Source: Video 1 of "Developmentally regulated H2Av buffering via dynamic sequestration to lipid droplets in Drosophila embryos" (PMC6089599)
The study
The authors use live imaging of early Drosophila melanogaster embryos, with photobleaching and photoswitching, to study how the histone variant H2Av, which binds to lipid droplets (cytoplasmic fat storage organelles), is distributed between droplets, cytoplasm and nuclei.

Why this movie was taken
It follows the droplets themselves, as a comparison for experiments that track the histone. A living cleavage-stage embryo expresses LSD2-YFP (green), a Perilipin-family protein that marks lipid droplets. No histone marker is shown. It is a FRAP experiment: a region was bleached with laser light, and the same focal plane was then imaged by confocal microscopy. Two sequences from the same embryo are combined. Left, large panel: the area with the bleached region (the large dark, roughly round area). Top right, small panel: a region away from the bleached one. Images every 15 s; the printed clock appears to be min:s, from 00:00 to 02:45 in the usable frames. Playback 7 frames/s. Scale bar in the left panel 20 µm; the right panel's bar has no stated length.

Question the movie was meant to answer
How does the LSD2-YFP signal behave over a few minutes, inside the bleached region and away from it?

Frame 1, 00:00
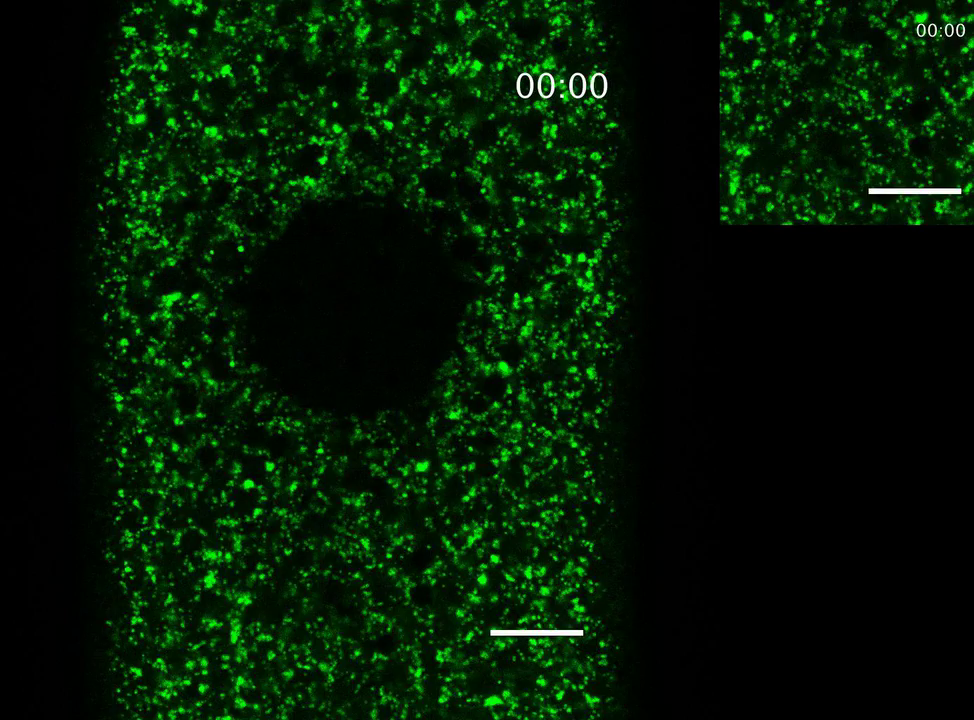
The cleavage-stage embryo is a syncytium: its nuclei divide in one shared cytoplasm, with no membranes between them to confine organelles. The mother stocked this cytoplasm with lipid droplets, each a neutral-fat core under a phospholipid monolayer coated with proteins. LSD2, the perilipin tagged here, sits on that coat, where perilipins help control access to the stored fat. From other work, droplets in these embryos are about half a micrometre across and are moved along microtubules by kinesin-1 and dynein [PMC3051913]; they carry H2Av on the anchor protein Jabba [PMC3491588].

Droplets now crowd the cytoplasm as LSD2-YFP puncta, and the larger bright patches are probably clusters the microscope cannot separate. Rounded gaps a few micrometres wide are probably yolk vesicles, or possibly nuclei, which exclude droplets. The bleached region, about 50 µm across, keeps only about 8% of the surrounding signal on the display scale, but its droplets should still be there, carrying LSD2 whose YFP no longer fluoresces.

Recovery could come by two routes. If labelled droplets travel in, intact puncta should invade from the margin; if LSD2 exchanges through the cytoplasm, resident droplets should relight in place, even deep inside. The unbleached cytoplasm will report ordinary droplet motion and imaging-related fading. The comparison panel repeats, at the same scale, cytoplasm from just below the bleached region, so it is not an independent distant sample.

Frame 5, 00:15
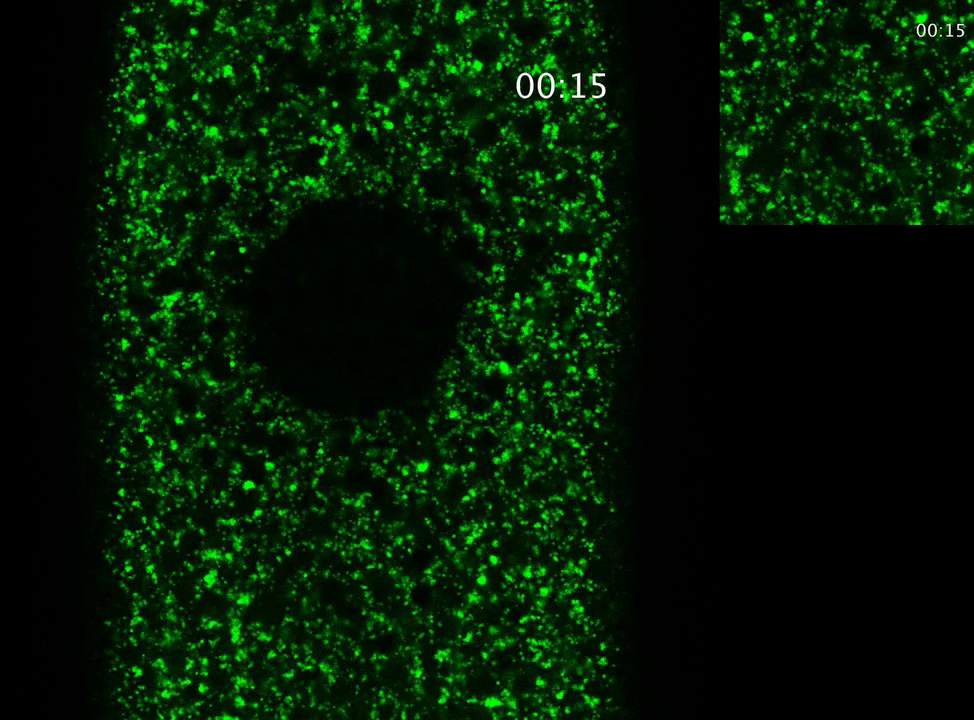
The droplets are holding on to most of their LSD2 at this timescale: after 15 s, no puncta like those outside have reappeared in the bleached interior. If most LSD2 cycled on and off within seconds, resident droplets should already be relighting strongly in place. The bleached cytoplasm has nevertheless begun to regain a faint signal, from about 8% to 10% of the surrounding level on the display scale, while the space outside the embryo is unchanged. The gain is much the same near the margin and deep inside, so no front is spreading inward. A small soluble pool of LSD2-YFP could do this, since a free protein could cross tens of micrometres in tens of seconds. YFP returning from a reversible dark state could too; such photoswitching is a known FRAP artefact [PMC4169462].

Labelled droplets have not travelled far inward either. The bleach margin stays sharp. Outside it, small puncta shift over short distances, most staying within about half a micrometre of an earlier position, while many large clusters and droplet-free gaps keep their places. The droplets therefore jostle locally, by motor-driven shuttling, cytoplasmic stirring or both, without net flow.

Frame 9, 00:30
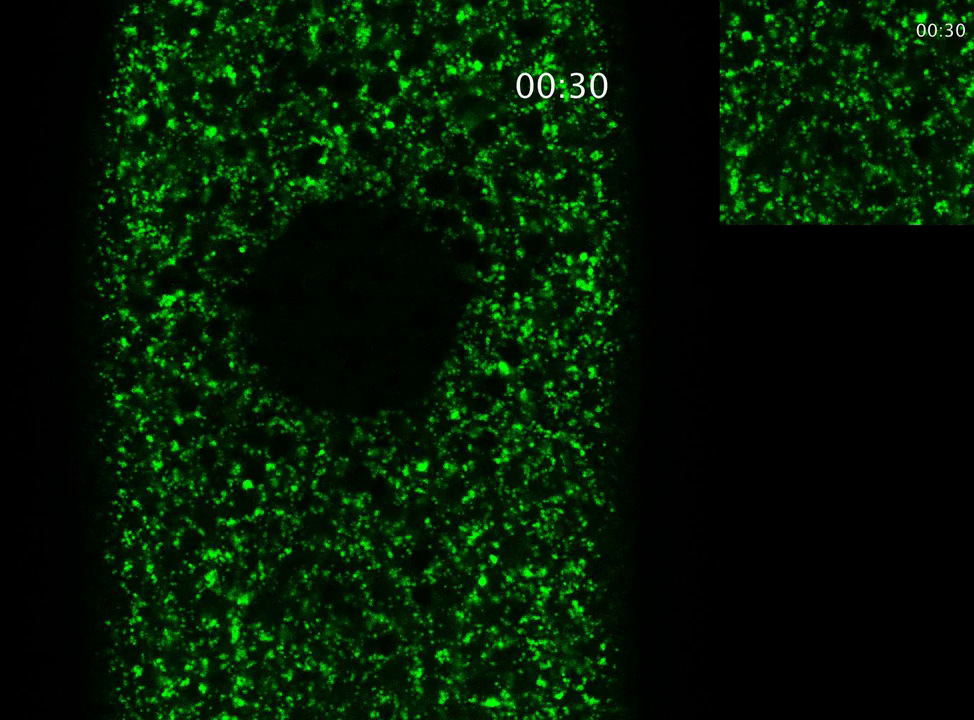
The droplets keep most of their LSD2 and their neighbourhood through a second 15 s interval, with no bright puncta relighting inside the bleached region. The faint haze there has grown again, to about 11% of the surrounding level on the display scale, and still about equally near the margin and near the centre. A freely diffusing pool big enough to matter should show first at the margin unless it spreads within one interval, so an even rise points to fast diffusion of a small pool or to YFP recovering where it stands. Continued lack of bright puncta makes rapid turnover of most of the coat less likely, but exchange over minutes is still possible.

Small puncta shift around the margin, while the large cluster beside the bleached region and several droplet-free gaps stay in place. The dark region keeps its outline, so the shared cytoplasm is not flowing appreciably across it. In other work, motors move these droplets at several tenths of a micrometre per second, so sustained inward runs could have carried some several micrometres by now. Probably their runs are short and often reverse, or droplets are held by crowded neighbours. Movement through the focal plane could also reshuffle puncta without filling the region.

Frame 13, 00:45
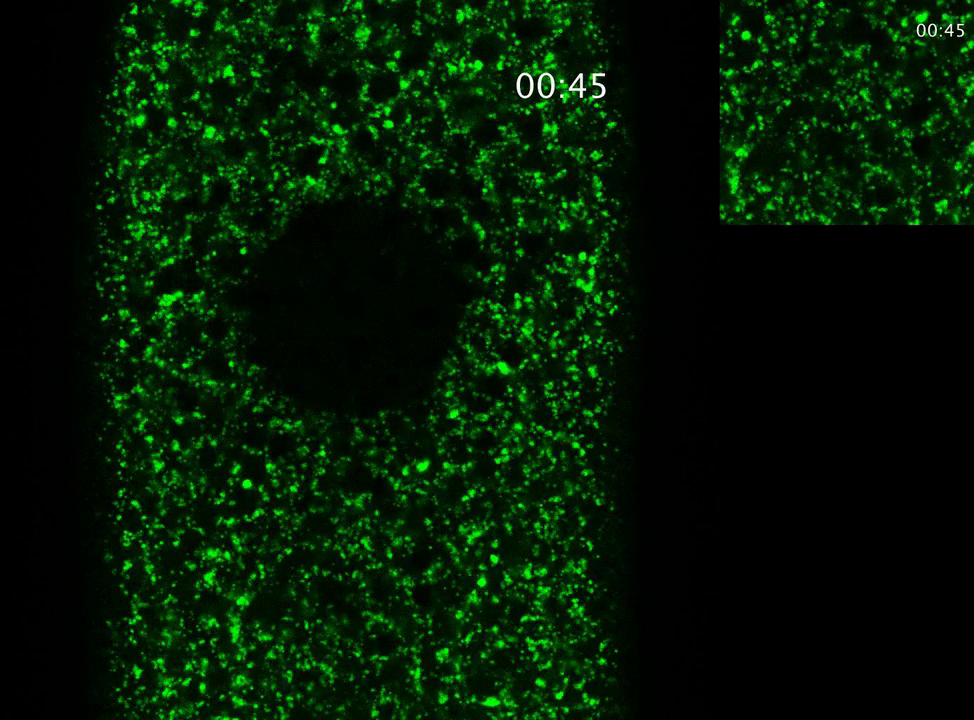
The droplets are still keeping most of their LSD2 and their neighbourhood. No bright puncta have relit inside the bleached region by 45 s, although the haze keeps rising, to about 12% of the surrounding level on the display scale. Unbleached cytoplasm shows no net fading, so imaging losses are not hiding a substantial recovery.

Motion is modest for most droplets. Over one 15 s step, the great majority of puncta outside still have a counterpart within about half a micrometre, and the largest bright bodies barely move, although one cluster near the margin changes shape slightly. Those bodies are probably droplet clusters slowed by drag or wedged between yolk vesicles. Small puncta also stay close by, so they too are probably hemmed in by crowded neighbours or pulled back and forth by opposing motors; a fast run that reversed between images would be missed.

This local jostling need not fill the region soon. If motor runs keep reversing, they behave like a random walk, mixing droplets across the margin over only a micrometre or so while the centre, more than 20 µm away, receives none.

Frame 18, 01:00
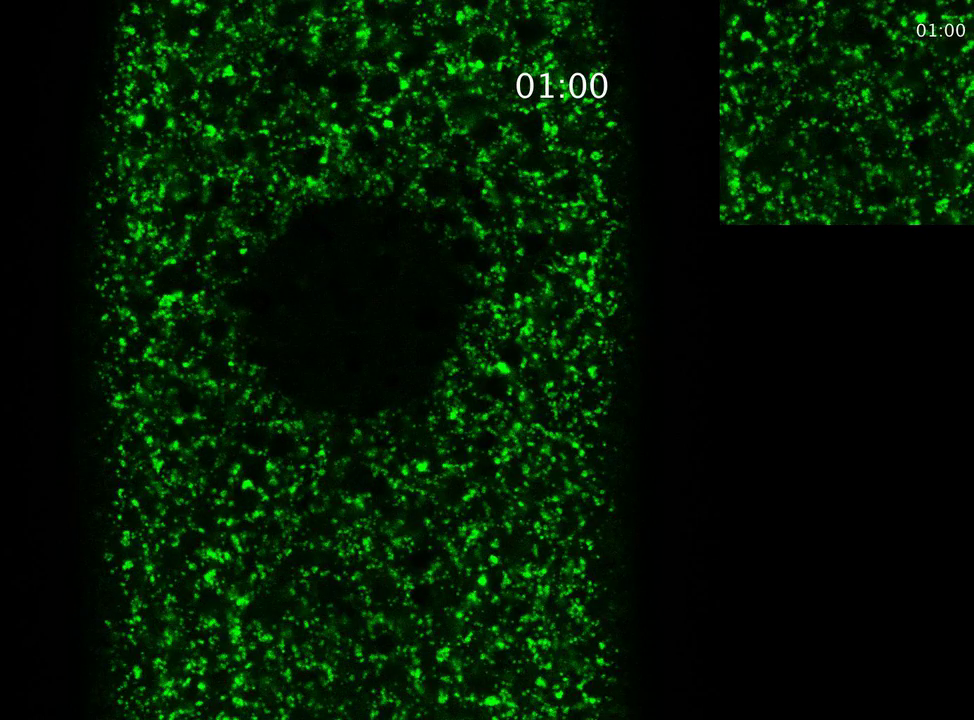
A full minute after bleaching, the droplets show no bulk exchange of LSD2: no puncta as bright as those outside have relit in the bleached interior. The haze has climbed to about 13% of the surrounding level on the display scale and outlines a few darker, rounded bodies, probably yolk vesicles. Those bodies have gained far less signal than the cytoplasm between them, so the haze comes from the cytoplasm rather than from detector background or yolk autofluorescence. A few faint spots now stand out within it, some 10 µm or more inside the margin. Too dim and too deep to be arriving labelled droplets, they are probably resident droplets or clusters relighting weakly, by LSD2 exchange or by YFP leaving a reversible dark state.

Small puncta have shifted again along the margin without moving inward together, and the large cluster beside the bleached region has stayed put. Above the region, droplets stretch into a short row along a droplet-free gap. Clusters below the region change outline slightly, so droplets may be leaving or rearranging within them, although a slight shift in depth could do the same.

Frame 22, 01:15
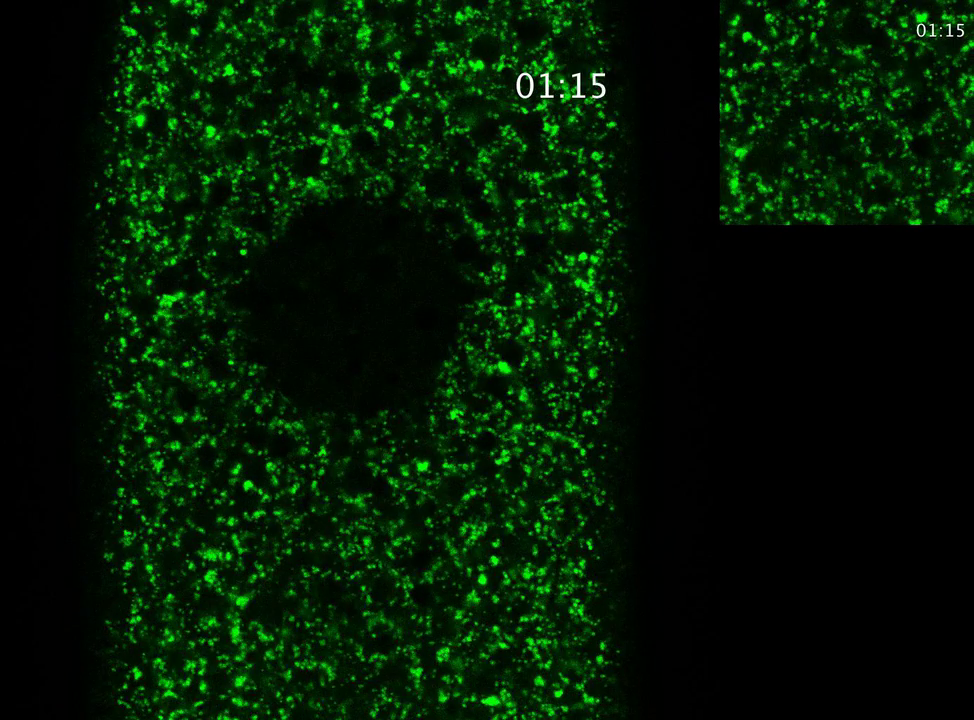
The droplets are still keeping most of their LSD2 after 75 s, with no bright puncta relit in the bleached interior. LSD2 leaving a droplet could be recaptured by a neighbour, and deep inside the region those neighbours carry mostly bleached protein. Hopping between droplets would therefore show first as a graded band of dim puncta just inside the margin. No such band is evident. Instead the haze rises about evenly, to nearly 14% of the surrounding level on the display scale, and more faint spots emerge, several in the same places as before and up to 18 µm inside. Relighting in place this evenly would fit slow exchange through a small pool that diffuses quickly, or YFP recovering from a reversible dark state.

The haze still surrounds darker rounded bodies in the same places, which favours stationary yolk vesicles in real cytoplasmic signal, though not necessarily newly arrived LSD2-YFP.

Outside, small puncta shift again, and an elongated cluster against a droplet-free gap above the bleached region looks looser. The large cluster beside the region and the neighbouring gaps hold their places, so droplets shuffle locally within a largely stationary yolk framework.

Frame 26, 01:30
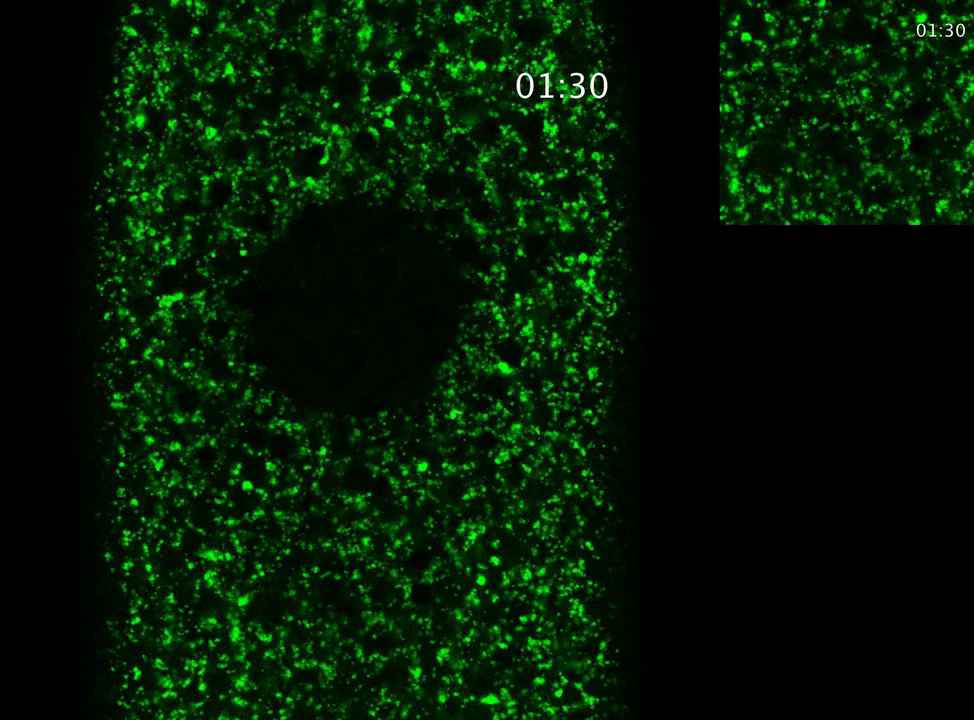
The droplets still keep most of their LSD2 after 90 s: the bleached interior shows no bright relit puncta and no graded band just inside its margin. Its haze continues to rise slowly, to about 14% of the surrounding level on the display scale, and several faint spots deep inside persist in place. The margin advances nowhere as a front, so droplet mixing across it remains limited to short distances.

The clearest rearrangement is above the bleached region, where LSD2-marked droplets again form a bright curved row, roughly 8 µm long, along one side of the droplet-free gap that was lined at 01:00. They have probably been pushed or hauled against a yolk vesicle and are following its surface, although a small change in depth could bring such a rim into focus. The large cluster beside the bleached region barely moves. One small punctum at the opposite margin also stays put, so small size alone does not guarantee mobility; local crowding or tethering may matter too.

The darker bodies in the bleached haze keep their places while the cytoplasm between them brightens, as stationary yolk vesicles would.

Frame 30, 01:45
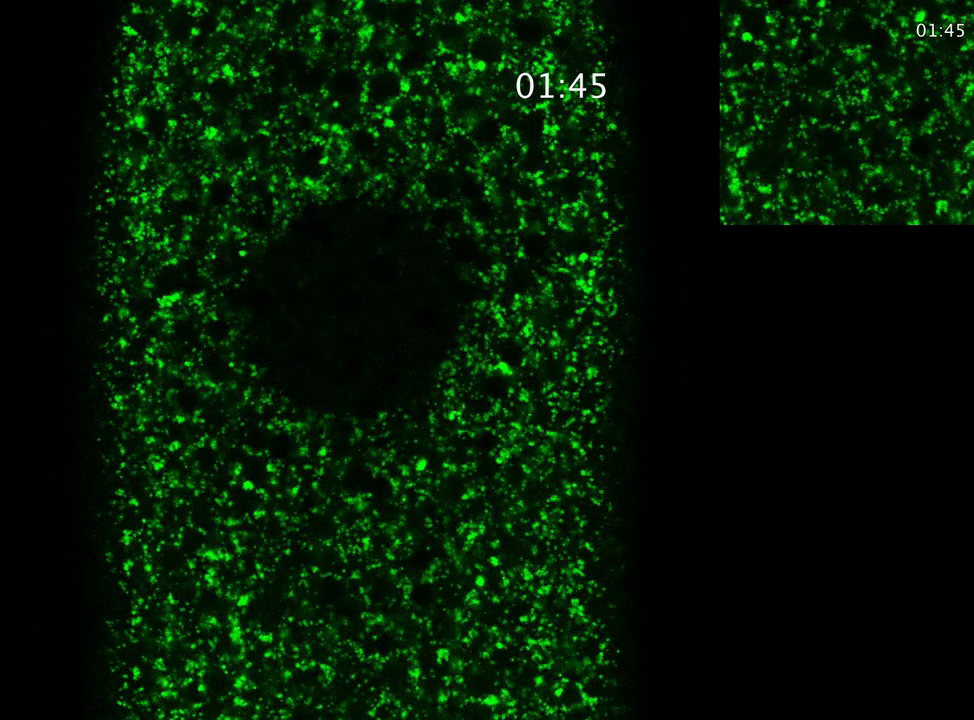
The droplets keep most of their LSD2 at 105 s: the bleached interior still has no bright relit puncta or graded band just inside its margin. Its haze creeps up again, to about 15% of the surrounding level on the display scale, more slowly than in the first 15 s. That slowing suggests a small quick component, such as a soluble pool or YFP leaving a dark state, followed by something slower.

The curved row of droplets above the bleached region has loosened into scattered puncta, although the gap beside it remains. Those droplets were therefore probably passing along or briefly pressed against a yolk vesicle, not stably attached to it; a slight change in depth could also remove the rim from view.

Below the bleached region, several large clusters and a patch of fine puncta hold their places while neighbours shift. That patch supports the idea that crowding or tethering, as well as size, sets how far droplets move.

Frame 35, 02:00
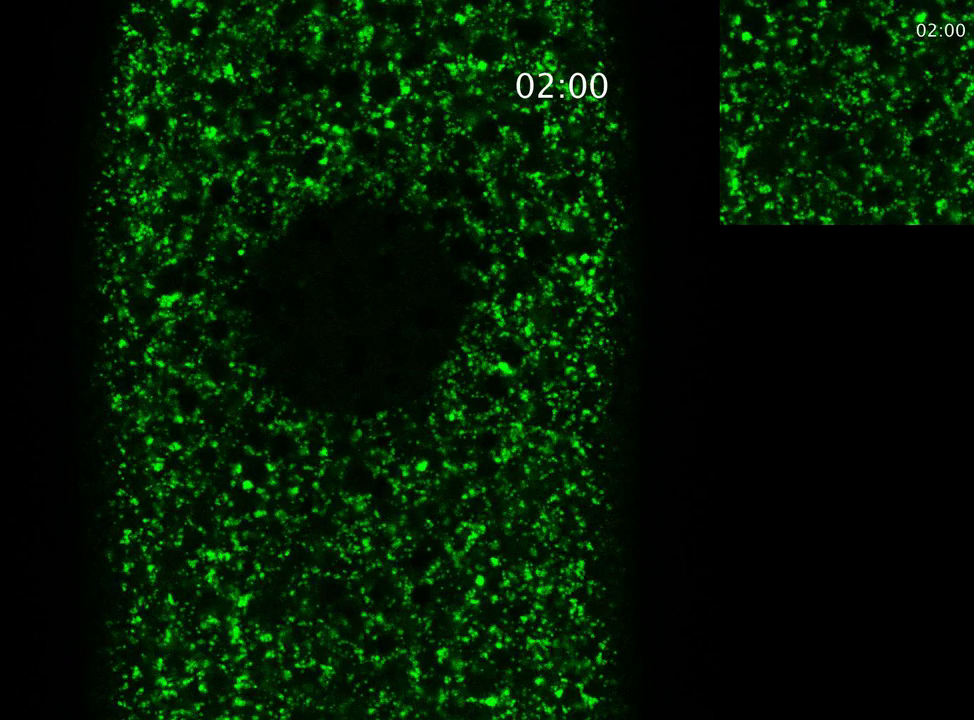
The droplets still keep most of their LSD2 and their neighbourhood two minutes after bleaching, with no bright relit puncta or graded inner band in the bleached region. Its margin is still sharp. If it has blurred by less than about 3 µm, droplets are spreading no faster than a few hundredths of a square micrometre per second, an upper limit that would leave the centre without labelled droplets for many minutes. Any histone signal that recovered much faster in a similar bleached area would therefore need to move independently of droplets rather than ride on them.

Inside, the haze reaches about 16% of the surrounding level on the display scale, and the faint spots within it stay in place, two of them about 11 µm in and brighter than at any earlier time. They behave like resident droplets relighting weakly rather than like arrivals.

Beside the bleached region, curved groups of puncta change shape within 15 s, while the large cluster near the margin stays. Droplet contacts are probably mostly transient, though depth changes could contribute. The darker bodies in the haze keep their places, as stationary yolk vesicles should.

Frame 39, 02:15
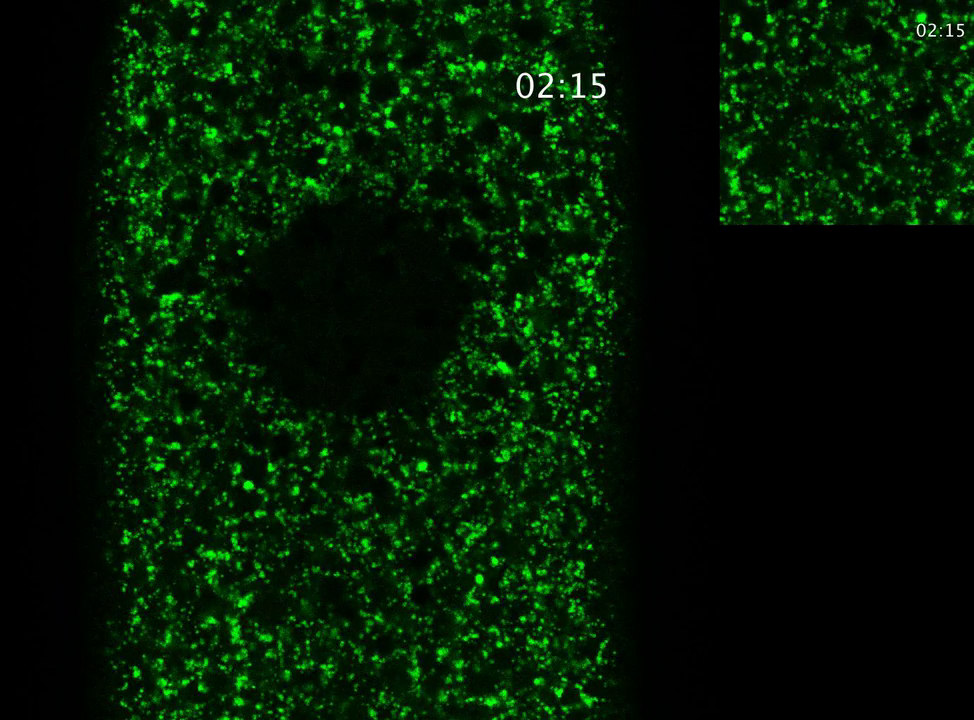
The droplets keep most of their LSD2 and their neighbourhood through another 15 s, with no bright puncta in the bleached interior and no graded band inside its margin. The haze rises a little further, to between 16% and 17% of the surrounding level on the display scale, and the faint spots in it persist in place.

The interior also bears on movement in depth. Labelled droplets rising or sinking into this plane should appear there as isolated puncta as bright as those outside, and none do; the faint spots reach at most about a quarter of a typical punctum's contrast and brighten gradually. Either droplets make few long vertical excursions, or the laser bleached a tall column, as ordinary confocal bleaching usually does, so that arrivals from just above or below are dark too.

Outside, small puncta again shift along the margin, while the large cluster beside it only changes outline slightly. Several compact bright bodies below the bleached region also stay put. Darker rounded bodies in the haze keep their places, further favouring stationary yolk vesicles: a slow framework around which droplets shuffle.

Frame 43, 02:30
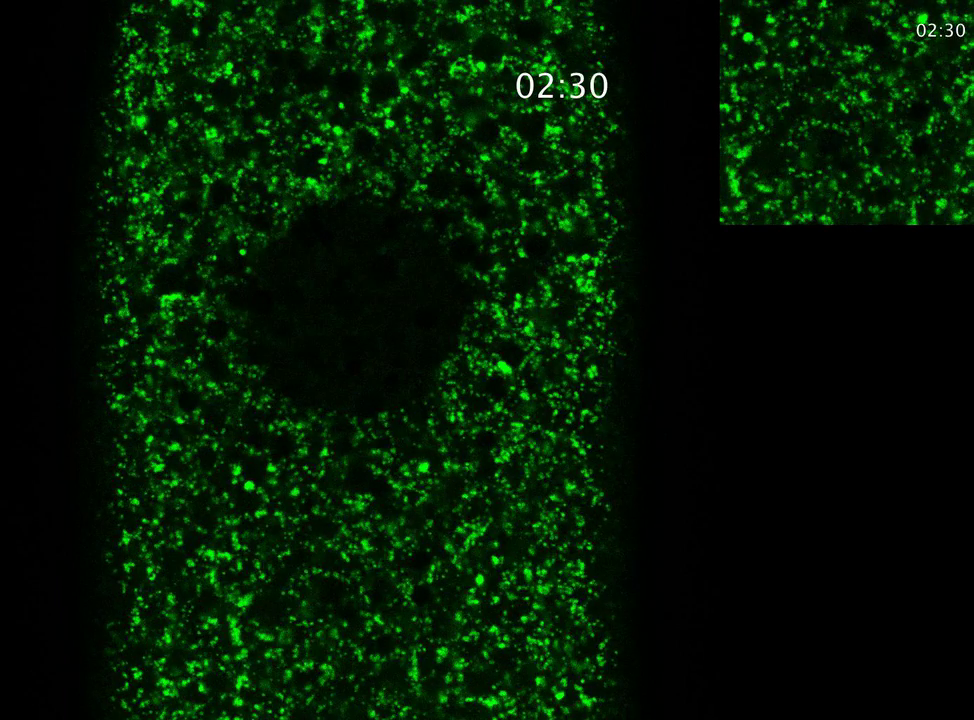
The droplets still keep most of their LSD2 and their neighbourhood after two and a half minutes. The bleached interior gains no bright puncta and its margin does not advance, but its haze is brighter again, at about 17% of the surrounding level against 8% at the start, on the display scale. If that whole gain were LSD2 exchanging onto resident droplets at a steady rate, LSD2 would stay on a droplet for about 25 minutes on average; any share due to a soluble pool or to recovering YFP would make the stay longer. The estimate is rough, because display brightness may not be proportional to protein.

The cytoplasm shows no bulk flow: the large cluster beside the bleached region, the lone punctum at the opposite margin and several droplet-free gaps hold their places, while small puncta shift between them. Below and to one side of the region, some droplets draw together into a straighter row. In other work, contraction-driven cytoplasmic flows are strong in nuclear cycles 4–6 and much smaller from cycle 7 [PMC10645513]. This recording may cover a quiet phase or a later cycle, so its limited mixing should not be extended to all of cleavage.

